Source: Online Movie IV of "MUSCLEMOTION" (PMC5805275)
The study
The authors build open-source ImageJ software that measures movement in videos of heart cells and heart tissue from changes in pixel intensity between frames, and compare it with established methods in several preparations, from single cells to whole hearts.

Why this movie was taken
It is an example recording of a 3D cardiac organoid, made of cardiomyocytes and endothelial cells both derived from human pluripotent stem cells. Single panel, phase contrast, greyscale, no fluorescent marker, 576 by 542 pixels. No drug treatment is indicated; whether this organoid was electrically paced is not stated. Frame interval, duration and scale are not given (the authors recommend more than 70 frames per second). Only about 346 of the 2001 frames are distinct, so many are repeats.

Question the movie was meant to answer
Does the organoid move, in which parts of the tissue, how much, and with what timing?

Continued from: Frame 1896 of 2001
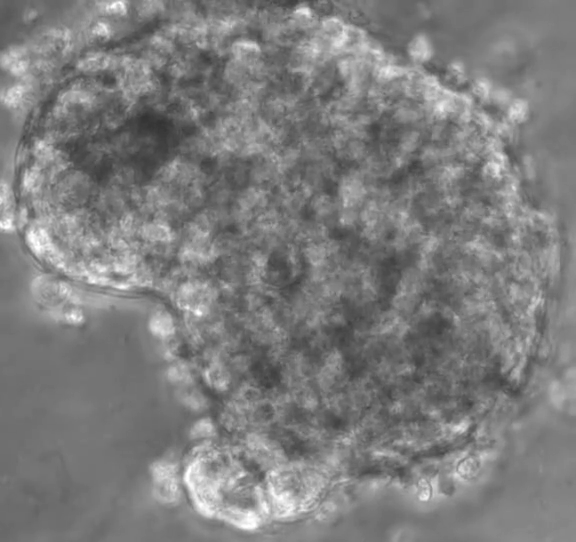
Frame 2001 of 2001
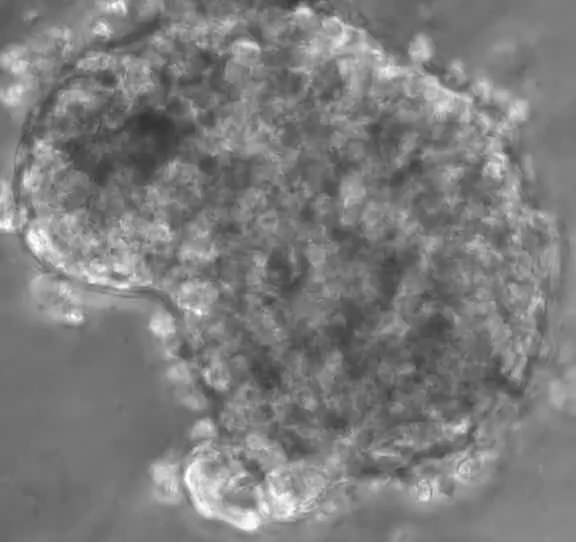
The organoid makes its nineteenth beat and is entering its twentieth when the recording ends. The nineteenth rises near frame 1899, peaks about frame 1905 and has relaxed by about frame 1935, after which the cardiomyocytes rest through frame 1997. At frame 2001 the lobe has moved outward by about two fifths of a full beat while the lower body, bud and lower-edge cells go the other way, so the tissue is contracting again. Fine detail is lost in the last frame, even in the cell-free medium, because of compression, but that doesn't produce opposed shifts of the two ends.

The nineteen complete beats follow one another at 103 frames, with intervals differing by no more than about one frame, a variation of about 0.3%. Spontaneous human stem-cell clusters usually vary by 2 to 3% (PMC6773847), so electrical pacing is probable. The final upstroke falls where this cycle predicts.

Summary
This organoid beats regularly throughout. It makes nineteen complete contractions and is starting a twentieth when the recording ends, with about 103 frames between upstrokes. In each beat the lobe swings away from the main body while the lower body, bud and lower-edge cells move the other way, so the tissue lengthens by about 1% along that axis and then recoils. The fast rise and slower return identify the wider shape as the contracted one and the shape in the first frame as relaxed. Calcium release, cross-bridge pulling and calcium removal would explain that time course, but these molecular steps are inferred from other work.

The beats keep the same pattern and nearly the same size. Each returns to rest, so there is no contracture, fatigue or extra beat. The lobe's resting position drifts slowly outward by about a quarter of a beat's excursion, probably passively. Frames about one or five cycles apart can look alike although whole beats lie between them. Texture is also redrawn without movement when the video encoding refreshes, as near frame 1751.

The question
The organoid moves, and its parts move together. The lobe moves most, by about 0.6% of the organoid's width; the lower body and bud move roughly half to two thirds as far, and the upper body and far rim hardly at all. The neck between lobe and body is stretched 3 to 4% along the axis joining them and narrowed by about 2% across it. Loosely attached cells are carried along.

Each beat rises in about 8 frames, loses half its displacement about 8 frames after the peak, and is about 90% relaxed some 25 to 30 frames after it. The tissue is nearly still for well over half the cycle. The lobe reaches half its rise about 0.6 frame before the lower body and 0.8 frame before the bud, too close to separate conduction from differences in local mechanics. Intervals vary by only about 0.3%, against 2 to 3% in spontaneous human stem-cell clusters (PMC6773847). Pacing is therefore probable, though not stated; similar microtissues have been paced at 0.5 and 1 Hz (PMC5358113). Times in seconds and distances in micrometres remain unknown. Above 70 frames per second, the cycle would be shorter than about 1.5 seconds.

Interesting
1. The organoid lengthens in the plane of view when it contracts. Because muscle cells only pull, they probably shorten in depth or across the neck and squeeze the lobe outward, but tilting of the lobe could look similar. I have moderate confidence. Volumetric imaging of a beat with labelled sarcomeres, before and after blocking myosin with blebbistatin, would test it.

2. The lobe meets the main body across a persistent notch, perhaps where two aggregates fused, yet both parts contract almost together. They may be well coupled by gap junctions, or a field stimulus may excite both at once. The synchrony is clear, its cause a guess. Optical mapping while stimulating only the lobe, with and without a gap-junction blocker, would distinguish them.

3. The lobe's dark patch is carried along with each beat and keeps its form, so it is a stable structure: dense tissue, a dying oxygen-poor core or a cavity. Large cardiac spheroids, above about 500 micrometres, can form an ischaemic core (PMC10865285), but no scale is given here. Confocal sections stained for troponin, CD31, hypoxia and cell death would show what it is and whether it contributes force.

